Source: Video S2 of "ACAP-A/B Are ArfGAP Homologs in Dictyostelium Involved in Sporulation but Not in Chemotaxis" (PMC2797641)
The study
The authors identify two proteins of the social amoeba Dictyostelium discoideum, ACAP-A and ACAP-B, related to mammalian ArfGAPs (regulators of Arf GTP-binding proteins, linked to membrane traffic and actin). They disrupt both genes and compare the cells with the wild-type strain AX2 in growth, development, actin organisation and movement.

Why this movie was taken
It is a micropipette assay on one population of double mutant cells, acap-A-/B(1-290): acap-A is disrupted and only residues 1-290 of ACAP-B, its BAR domain, are retained. Cells were starved and pulsed with 75 nM cAMP every 6 min for 5-6 h, then plated on a glass-bottomed chamber. A glass needle filled with 1 µM cAMP enters from the right, its tip near the centre. Single panel, greyscale transmitted light, no fluorescent marker. The caption gives one frame per 20 s (the methods say 10 s), played at 15 frames/s; 95 frames. No clock or scale bar. Video S1 is the wild-type counterpart; Videos S3 and S4 show the same mutant genotype.

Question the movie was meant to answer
How do cells lacking functional ACAP-A and ACAP-B behave, individually and as a group, when exposed to a point source of cAMP?

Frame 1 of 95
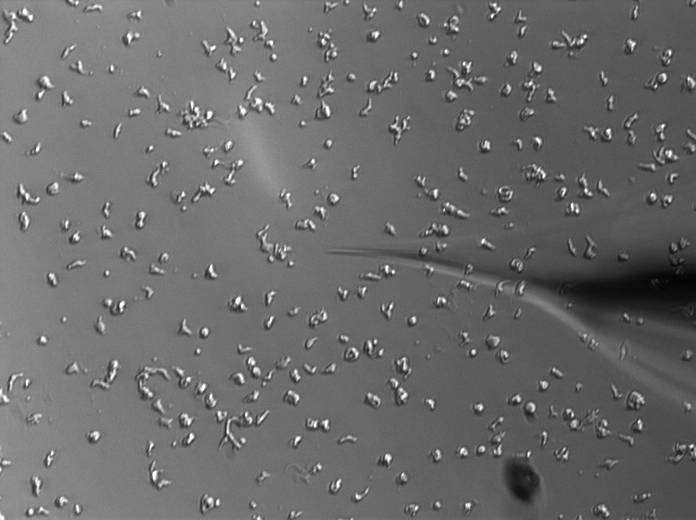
These are starved Dictyostelium cells making the switch from solitary feeding to collective aggregation. In wild-type cells, cAMP binds the receptor cAR1, and G-protein and Ras signalling then drive Arp2/3-dependent actin assembly on the side facing the source, while myosin II contracts the rear. Stimulated cells also make and secrete cAMP through adenylyl cyclase ACA, so neighbours are recruited and line up head to tail in streams. ACAP-A and ACAP-B probably tune this machinery by switching off Arf proteins, which link membrane traffic to cortical actin. These mutants lack ACAP-A and keep only the membrane-curving BAR domain of ACAP-B, so the needle tests whether they can still sense a gradient, polarise, crawl and relay.

At present the population is dispersed and not oriented toward the needle. Cells lie singly or in small clumps across the substrate, with only a few near the tip. Many are elongated, some are forked, and others are rounded, so at least part of the population can take on a polarised shape, but their long axes point in mixed directions. Short chains and an arc of cells away from the tip suggest some local contact or signalling, perhaps left over from pulsing. One frame cannot show whether any cell is moving.

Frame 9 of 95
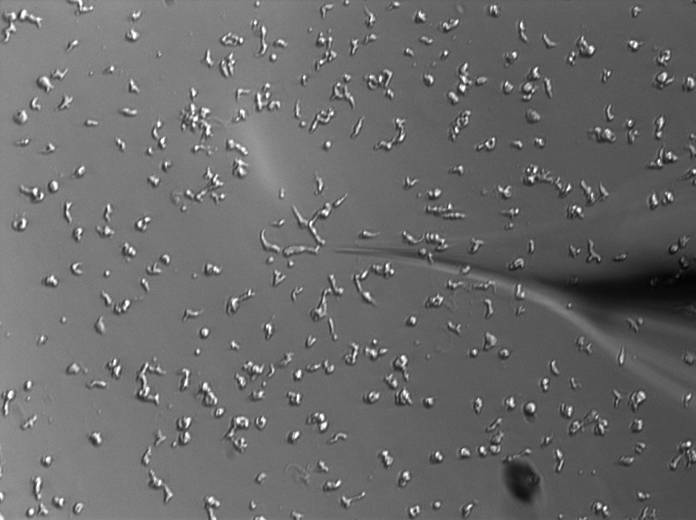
The mutant cells closest to the needle have begun to chemotax, so losing functional ACAP-A and ACAP-B does not abolish gradient sensing, polarisation or crawling. Over about 2.5 min at the caption's rate, the loose cluster beside the tip stretches into a curved file whose leading cell reaches almost to the opening. Cells from above join a branched chain converging on the same point, and several below become long and slender, some pointing toward the tip. cAR1 signalling is probably biasing actin assembly to the side facing the needle, with myosin II holding the rear narrow.

Head-to-tail contacts suggest that followers are drawn to the cells ahead, perhaps by secreted cAMP as well as adhesion, though a shared path up the needle's gradient would look similar. Farther out, cells change shape and regroup locally but keep mixed orientations, consistent with a steep gradient that has not recruited them. Without the wild-type movie alongside, speed cannot be judged normal or altered.

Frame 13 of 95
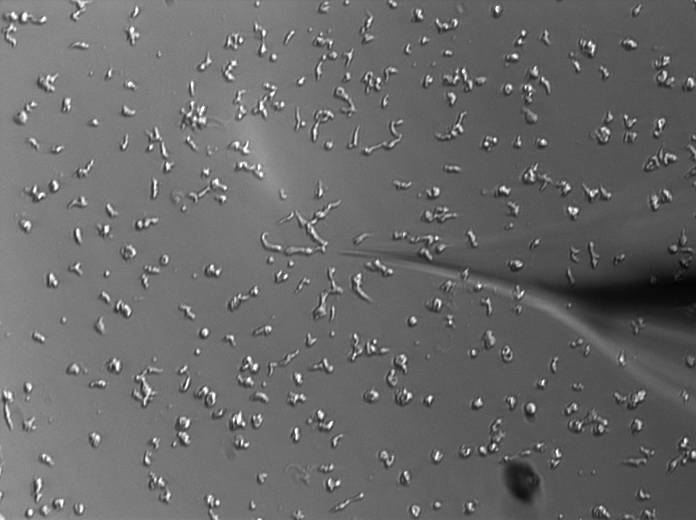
The mutant cells nearest the tip are holding their polarity and creeping up the gradient, but recruitment is hardly widening. The lead cell of the curved file gains only about half a cell length over these four intervals (about 80 s at the caption's rate), and the file and branched chain stay joined behind it. A cell just above the needle also stretches and edges toward the tip. This fits sustained actin assembly at the front with end-to-end adhesion behind.

Contacts elsewhere are being remodelled. Above the tip, a small group draws out into a longer file and then bends again; below it, an arc of cells parts, and an end-to-end pair beside the shaft comes apart into shorter cells. These links are therefore not yet stable streams. Distant cells extend, retract and turn with little net travel and no common direction, so they can remodel their cortex but are probably receiving too shallow a gradient, or too little relayed cAMP, to orient. A relay defect cannot be inferred from so short an interval.

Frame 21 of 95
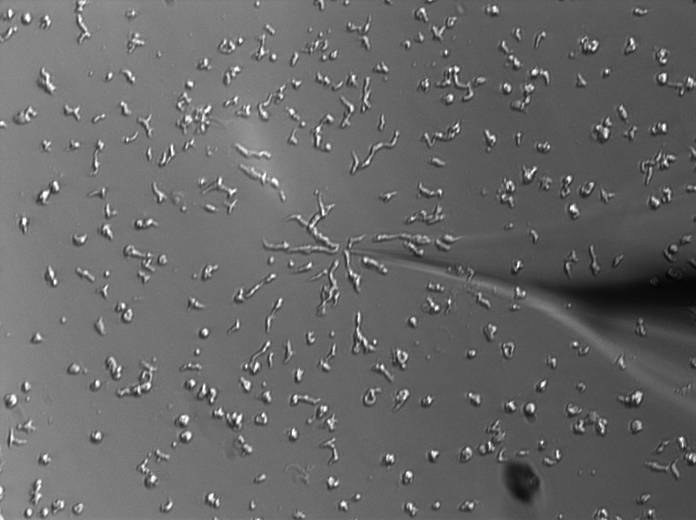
The gradient response has spread from one side of the tip to all sides: mutant cells now converge on the needle radially. Over about 160 s at the caption's rate, the curved file pulls straight, and its front meets the branched chain at the opening. Beside the shaft, a loose group stretches into a file led by a single cell that turns into the tip, while slender cells from below arrive almost head-on.

Several cell lengths out, cells that were rounded or clumped elongate and join in pairs or short files, many with their long axes toward the tip. The widening response could reflect cAMP diffusing outward, relay by responding cells, or both. The first file's tail barely advances as its front does, so the file lengthens, with trailing cells perhaps lagging or newly aligning. Beyond this zone, cells stay rounded or mixed in orientation, so any relay has not visibly organised the whole population.

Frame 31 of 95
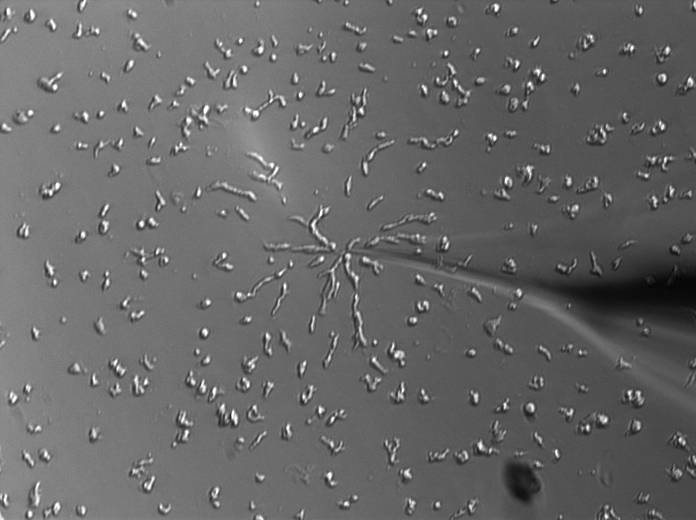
Late in this interval the mutant cells respond as a population: movement around the tip, above it and opposite the shaft drops abruptly. For about the first 120 s at the caption's rate (to frame 27), recruitment continues as before. The file below the tip extends up to the cells ahead and forms one stream reaching the opening, and on the side away from the shaft a loose group draws into a slender file angled toward the needle. Fronts advance more readily than rears, perhaps from slow rear release or weak polarity, and one outer file stretches and then splits, so linkage is fragile.

Then, within one to three frames (20–60 s), shape change falls to about half, first near and above the tip and then farther out opposite the shaft. Many cells there shorten or round, and the inner streams halt. Distant cells below and beside the shaft slow little, and their movement, unbiased until now, starts to point toward the needle. A spreading change this fast suggests a relayed cAMP wave, with cells probably pausing as cAMP rises before they repolarise. A sudden increase in the needle's output could do the same, and nothing here reports cAMP itself.

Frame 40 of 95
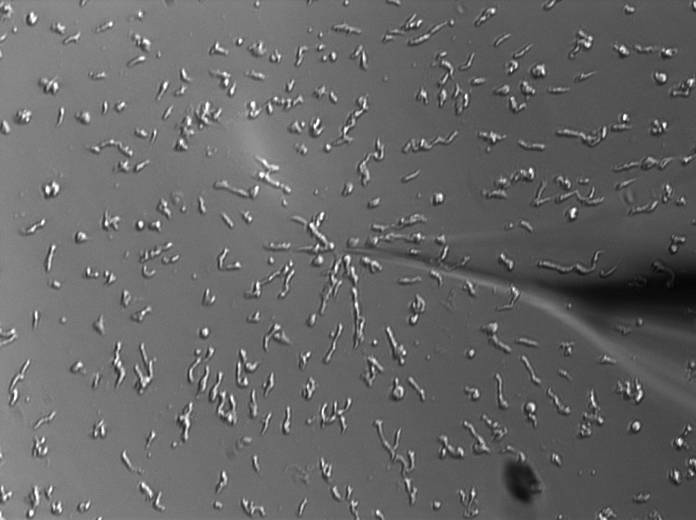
Mutant cells far from the needle now polarise almost together, following the sudden pause around the tip. Over about 180 s at the caption's rate, round cells and clumps on the shaft side and below the tip stretch into slender cells and files, many extending toward the centre; the share of elongated cells outside the inner zone rises from about a third to a half, mostly between frames 33 and 40. A relayed cAMP wave is the likeliest cause: neighbours would respond within a short window to rising cAMP, building actin at one end. A steadily widening gradient from the needle explains such distant, near-synchronous elongation less well, though a jump in its output is not excluded. These cells also make net progress toward the needle, whereas cells opposite the shaft elongate more patchily and hardly advance.

The inner streams, halted since the pause, stay nearly still. The stream below separates from a rounding cell at the tip, and nearby files shorten or bend, perhaps through receptor adaptation or saturation by high cAMP. Lacking functional ACAP-A and ACAP-B therefore does not prevent collective polarisation, though its efficiency remains unmeasured.

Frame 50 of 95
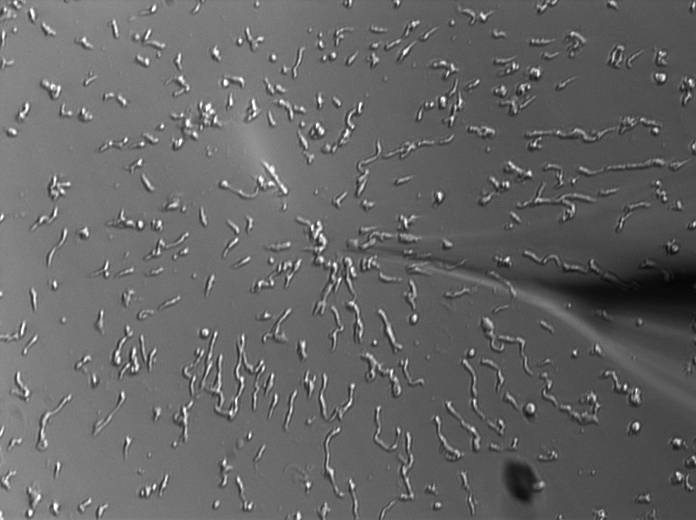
The wave of polarisation is now being turned into directed streaming across much of the mutant population. Over about 200 s at the caption's rate, cells below the tip lengthen into near-parallel files pointing toward the needle, mostly in the first two-thirds of the interval. Files above the shaft join into long chains, and a bent file above the tip gains a long tail. Cells opposite the shaft, patchy before, now elongate too, but their long axes show almost no overall bias toward the tip; the nearer ones creep inward, while the farther ones make only a slight advance. Their later polarisation fits a relayed signal reaching them late or weakly, although diffusion from the needle may contribute.

Fronts again outrun rears: several files below stretch forward while their bases stay nearly fixed, and some neighbours share a base, forming U or V shapes. Persistent rear adhesion or weak myosin II-driven retraction could explain this, but neither is tested.

The inner streams still do not advance; one breaks into shorter pieces while cells bunch at the tip, consistent with adaptation or receptor saturation.

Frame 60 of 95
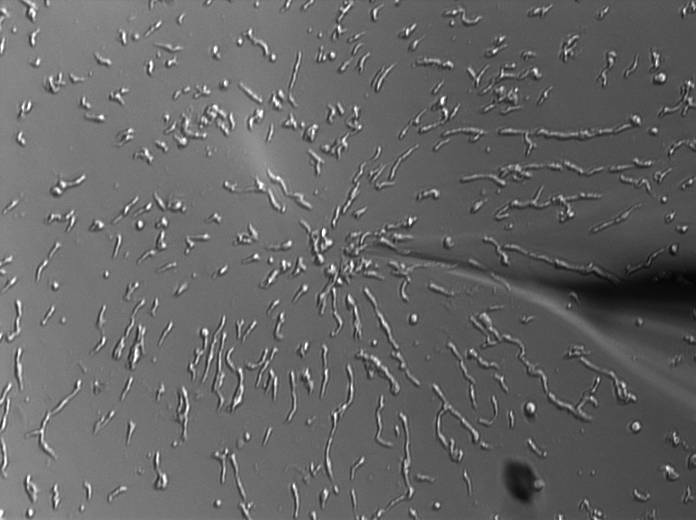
Streaming has become the main behaviour around much of the tip, as mutant files join end to end and carry cells up the gradient. Over about 200 s at the caption's rate, chains above the shaft link with cells ahead and reach toward the needle. Below the tip, one file advances through a former U-shaped group, another picks up followers, and two neighbours converge at their fronts into a branched stream. Such merging suggests local attraction, probably secreted cAMP plus cell adhesion, rather than only parallel climbing of the needle's gradient.

Rear retraction is evidently possible: two chains above the shaft draw their tails inward, and the bent file advances close to the tip as it splits in two. Many rears below still barely move, so any retraction weakness is not uniform.

Opposite the shaft, distant cells now travel toward the needle at several times their earlier net rate, along oblique paths, so the directed response has reached that side as well. Most stay single, and several of those nearest the tip shorten, so directed crawling there has not become streaming; lower local density or weaker relay could explain this. Cells at the opening remain bunched, without forming a tight mound.

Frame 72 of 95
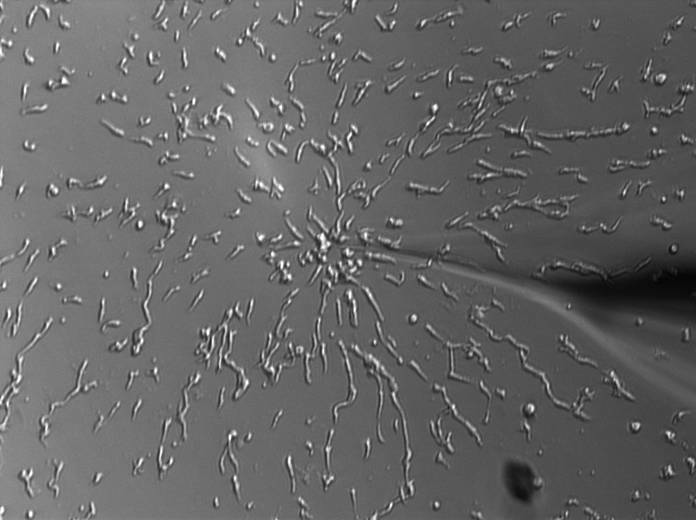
Mutant streams are now delivering cells to the needle from several directions, while some chains farther out come apart. Over about 240 s at the caption's rate, files below the tip join head to tail into a long, thin stream ending at the gathered cells, and scattered cells above link into a branched stream to the same place. Arriving cells point inward around a centre of rounder ones, still a loose rosette. High, nearly uniform cAMP may blunt direction sensing there, while weak cohesion could also keep the mound from tightening.

Above the shaft, the middle chain fragments and the one nearest the shaft splits, while the uppermost barely advances; its neighbours extend diagonally inward. Adhesion or fading relay could limit these links, but this movie cannot separate them. Below, two converging files still trail long, nearly fixed rears, and parallel files farther out draw into a tangled group, consistent with local attraction.

Opposite the shaft, a clump stretches into a file, so streaming now begins there too, though most cells travel singly.

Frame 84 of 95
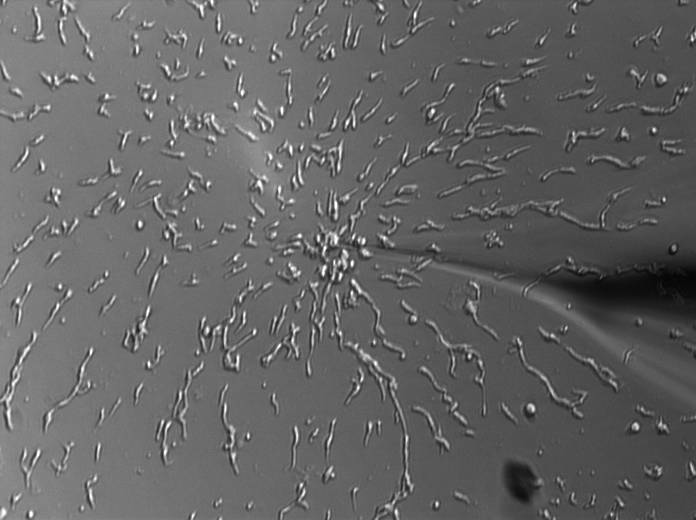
The mutant cells gathered at the needle are packing more closely as their supply lines are rebuilt. Over about 240 s at the caption's rate, elongated cells on the side opposite the shaft draw into the rosette, and its radial arms give way to a more compact group of rounder cells. Adhesion and high local cAMP may favour this, but it is not yet a tight mound.

Above the shaft, neighbouring files link into one long branched stream nearing the tip. The uppermost chain snaps partway along: its inner half moves on to join that stream, while its outer half is left behind. A chain nearer the shaft gains followers at its outer end, so recruitment from behind continues even as other links fail. Below, the rear of the longest stream stays nearly fixed while its partner branch breaks up, and the long file nearer the shaft splits into front and rear pieces. Uneven traction against weak cell-cell adhesion could cause these breaks.

The file I took as the start of streaming opposite the shaft fragments, leaving a rear clump, so it was transient. Many cells there are short and mixed in heading, perhaps between relay waves or weakly stimulated, though as a group they still drift toward the needle.

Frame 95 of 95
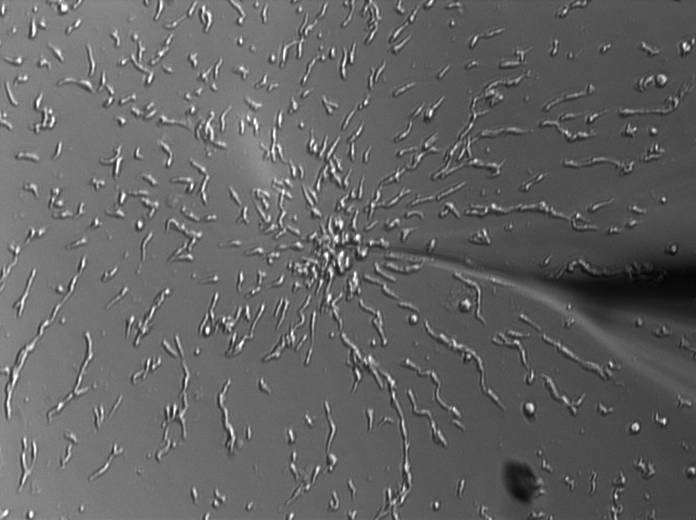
The mutant population ends the movie still aggregating, with recruitment and breakage running side by side. Over about 220 s at the caption's rate, many cells just opposite the shaft elongate again and point into the rosette, which supports my suggestion that they were between relay waves, although local gradient changes could do the same. Farther out on that side, long axes remain mixed, yet the cells keep making net, oblique progress toward the needle.

Below, peripheral files push their fronts inward, and the outermost joins cells ahead into a long stream while its rear barely moves. The longest stream's base also stays fixed. The branched stream above the shaft parts as its front cells move on, and a file below the shaft breaks in two. The rosette gains inward-pointing arrivals but remains a loose group, not a tight mound.

Gradient sensing, polarity, crawling and streaming therefore all persist without functional ACAP-A and ACAP-B. Relay is likely but was not measured directly. Fragile links, slow rears and an open rosette are no evidence of a defect, since wild-type AX2 cells show all three in their own needle assay; subtler changes in speed or actin organisation remain possible.

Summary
Starved Dictyostelium cells read extracellular cAMP through cAR1, polarise their actin and myosin, crawl toward its source and normally relay the signal. Times use the caption's 20 s per frame; at 10 s they halve. At the start these mutants were scattered, without a common heading. By about 3 min (frame 9) the nearest cells were extending toward the tip, and by 7 min (frame 21) short files converged on it from several sides. At about 9 min (frame 28) cells around the tip, above it and opposite the shaft abruptly slowed, while distant cells below and on the shaft side began to drift toward the needle. By 13 min (frame 40) many distant cells had elongated almost together, probably in response to relayed cAMP, while inner streams stayed stalled. From 16 to 24 min (frames 50–72) files joined head to tail into long, sometimes branched streams, mainly below the tip and above the shaft, and distant cells opposite the shaft began steady, oblique progress inward. By 28–31 min (frames 84–95) the rosette was more closely packed and still receiving cells. Streams kept joining and breaking, no tight mound formed, and cells opposite the shaft mostly stayed single.

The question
Cells lacking functional ACAP-A and ACAP-B respond to a point source of cAMP both individually and as a group. Single cells elongate, orient and crawl toward the needle (frames 9–21); a population-wide change of behaviour begins at frame 28, many farther cells polarise together by 40, and files join into streams feeding a central gathering (50–95). These proteins, apart from the BAR domain retained from ACAP-B, are therefore not required for gradient sensing, polarity, migration or streaming. Wild-type AX2 cells in S1 behave alike in outline: a sudden slowing spreads outward (about frame 11 there), then streams feed an open gathering. One movie of each cannot rule out modest differences in speed, directionality or stream stability, and relay is inferred rather than measured.

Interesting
1. A slowing that spreads within one to three frames (28–30) precedes elongation of distant cells (33–40). Cells just opposite the shaft later shorten and re-elongate twice, with low points near frames 55 and 84, or about 9 min apart (5 min at 10 s per frame). In other Dictyostelium populations cAMP waves recur every 5–10 min (PMC4938087), so relayed waves could explain both; a jump in needle output could also cause the first. Confidence is moderate for the first, low for repeated waves, which rest on few cells. Test: image a cAMP FRET reporter, log needle pressure, and repeat with the adenylyl cyclase ACA blocked or deleted.

2. Many files advance at the front while their rear cells barely move (31–95), though some cells are released and move on. AX2 streams also have nearly fixed rears, so this is probably not a mutant trait; strong rear adhesion or late recruitment of followers could explain it in both. Test: track rears in both strains with myosin II-GFP and interference reflection imaging of adhesion.

3. Inner streams stall from frame 28 to about 50, and the later rosette stays loose, as the AX2 gathering also does. High cAMP may saturate receptors and blunt direction sensing, or cohesion may still be weak at this stage. Confidence is low. Test: vary needle concentration, withdraw the needle, image a PIP3 reporter and assay cell-cell adhesion.

